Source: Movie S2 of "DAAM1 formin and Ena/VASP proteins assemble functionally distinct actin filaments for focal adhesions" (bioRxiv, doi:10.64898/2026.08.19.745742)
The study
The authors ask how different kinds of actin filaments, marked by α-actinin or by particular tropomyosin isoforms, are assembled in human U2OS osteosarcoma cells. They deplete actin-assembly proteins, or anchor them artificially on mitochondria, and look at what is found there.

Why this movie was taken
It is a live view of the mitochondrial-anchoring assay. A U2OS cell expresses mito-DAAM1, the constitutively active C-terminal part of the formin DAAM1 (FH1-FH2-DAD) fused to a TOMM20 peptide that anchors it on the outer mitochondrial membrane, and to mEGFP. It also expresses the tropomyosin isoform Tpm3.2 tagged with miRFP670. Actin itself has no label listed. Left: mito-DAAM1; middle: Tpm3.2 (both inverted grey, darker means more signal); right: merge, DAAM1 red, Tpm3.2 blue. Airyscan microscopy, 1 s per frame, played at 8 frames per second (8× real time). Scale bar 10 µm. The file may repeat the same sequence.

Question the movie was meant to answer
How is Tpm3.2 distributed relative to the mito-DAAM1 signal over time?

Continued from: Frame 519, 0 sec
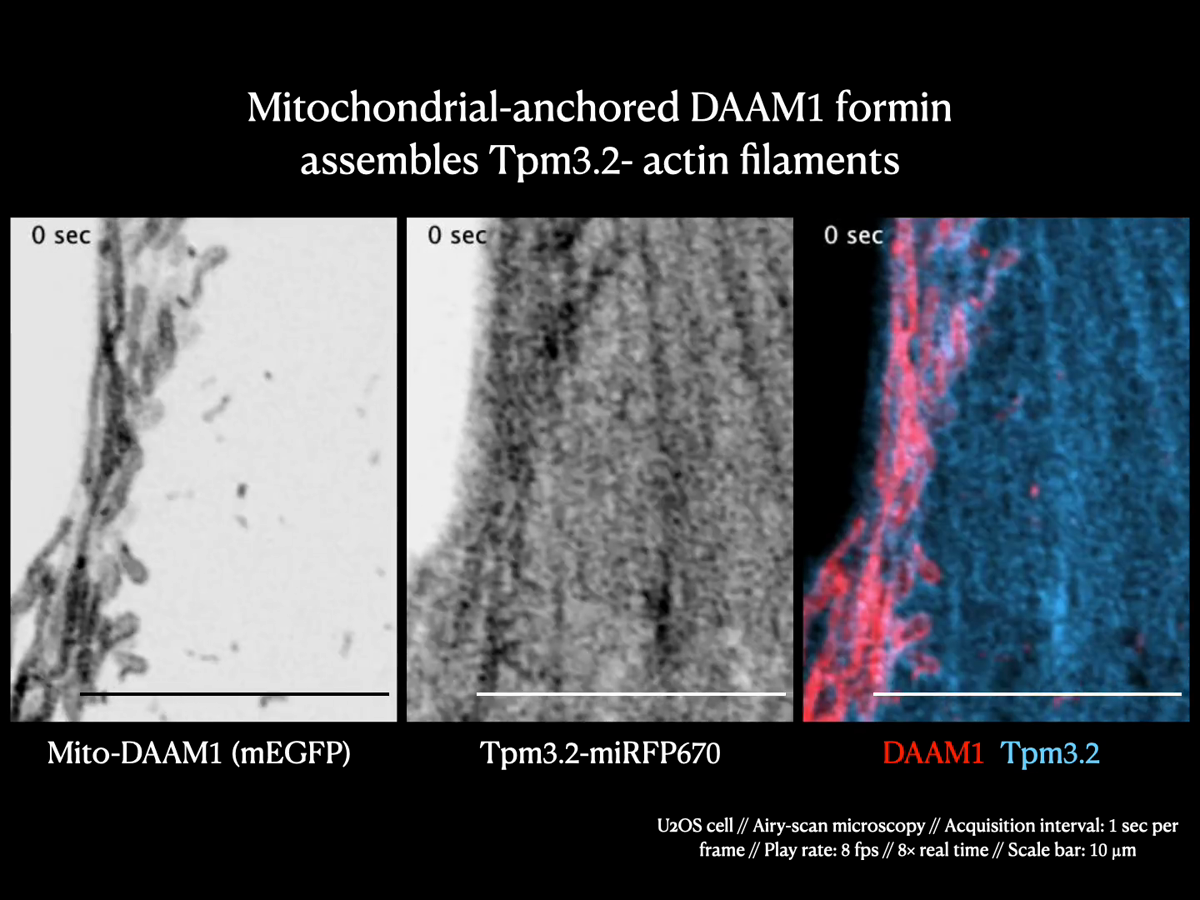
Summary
DAAM1 without its autoinhibitory half should nucleate and elongate actin wherever it is anchored, here on the outer mitochondrial membrane; tropomyosins such as Tpm3.2 can then coat the filaments. At 0 s, DAAM1-bearing mitochondria crowd along the cell margin, while Tpm3.2 lies mostly diffuse, in patches and in stress-fibre-like bundles. One mitochondrion hooks inward by about 8 s; Tpm3.2 appears along it from 9 s, traces its crown by 13 s and runs down its limb from about 16 s. A slender neighbour gains Tpm3.2 by 24–27 s. Both have clear coats at 31–32 s, with paired lines on the slender one. The coats fluctuate but follow the mitochondria through extension (42–57 s), bending and pivoting (57–67 s), while DAAM1 persists, which suggests filament turnover or tropomyosin exchange. Tpm3.2 lines also emerge along packed upper mitochondria from about 44 s, but stay patchy in the lower group. Meanwhile the whole visible cell edge retracts about 2 µm and the interior Tpm3.2 streak weakens after 50 s. Both channels brighten abruptly together at 13, 22 and 34 s, so signal changes at those moments are not biology. The recording ends at 68 s; later frames are replays.

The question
Tpm3.2 becomes enriched along some mito-DAAM1 mitochondria and moves with them, but its coverage is selective and changes within seconds. Frames at 25–27, 31–32, 36–37, 44–46 and 56–67 s show this best; 0 s shows the contrast. Tpm3.2 also persists on an interior streak without matching DAAM1, so the two do not overlap fully. The answer is clear for the exposed mitochondria and moderate for the upper band, where the two signals come to coincide; it is weak for the lower group. In the authors' companion z-stack, Tpm3.2 likewise lines exposed mitochondria in another mito-DAAM1 cell and fades within several tenths of a micrometre of height, so focus can mimic loss. The movie supports, but does not prove, assembly by DAAM1: actin is unlabelled, an inactive-formin control is absent, and captured filaments remain possible. So do endogenous mitochondrial filaments: in HeLa cells the related Tpm3.1 accompanies an actin wave around mitochondria without anchored formin (PMC13092864).

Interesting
1. Tpm3.2 fades over the last 1–1.5 µm of the arched mitochondrion when its tip runs about 1 µm in a second (44 s), then refills by 46 s. Tropomyosin may load after filament assembly. Confidence is low: the coat kept close to the same tip at about 0.6 µm/s (28–30 s) and to the slender tip at 53–55 s, while a slow tip was poorly coated at 13–25 s. Test: simultaneous fast imaging of actin, Tpm3.2 and mitochondria in 3D.

2. Neighbouring mitochondria with DAAM1 differ in Tpm3.2: the slender one is coated while the rounded one mostly is not. Actin supply, filament turnover or competing tropomyosins could decide this. Confidence is moderate that they differ, low on cause. Test: volumetric imaging with actin and a second tropomyosin, plus FRAP of both, since Tpm3.1 can exchange without actin turnover (PMC5158027).

3. The arched mitochondrion hooks before a visible coat and advances in bursts of about 0.6–1 µm/s. Microtubule motors may move it, as KIF5B does for thin mitochondrial tubules in other cells (PMC7478960), with the coat carried or added. Confidence is moderate for the order, low for the motor. Test: image microtubules, then compare nocodazole, actin inhibition and inactive DAAM1.

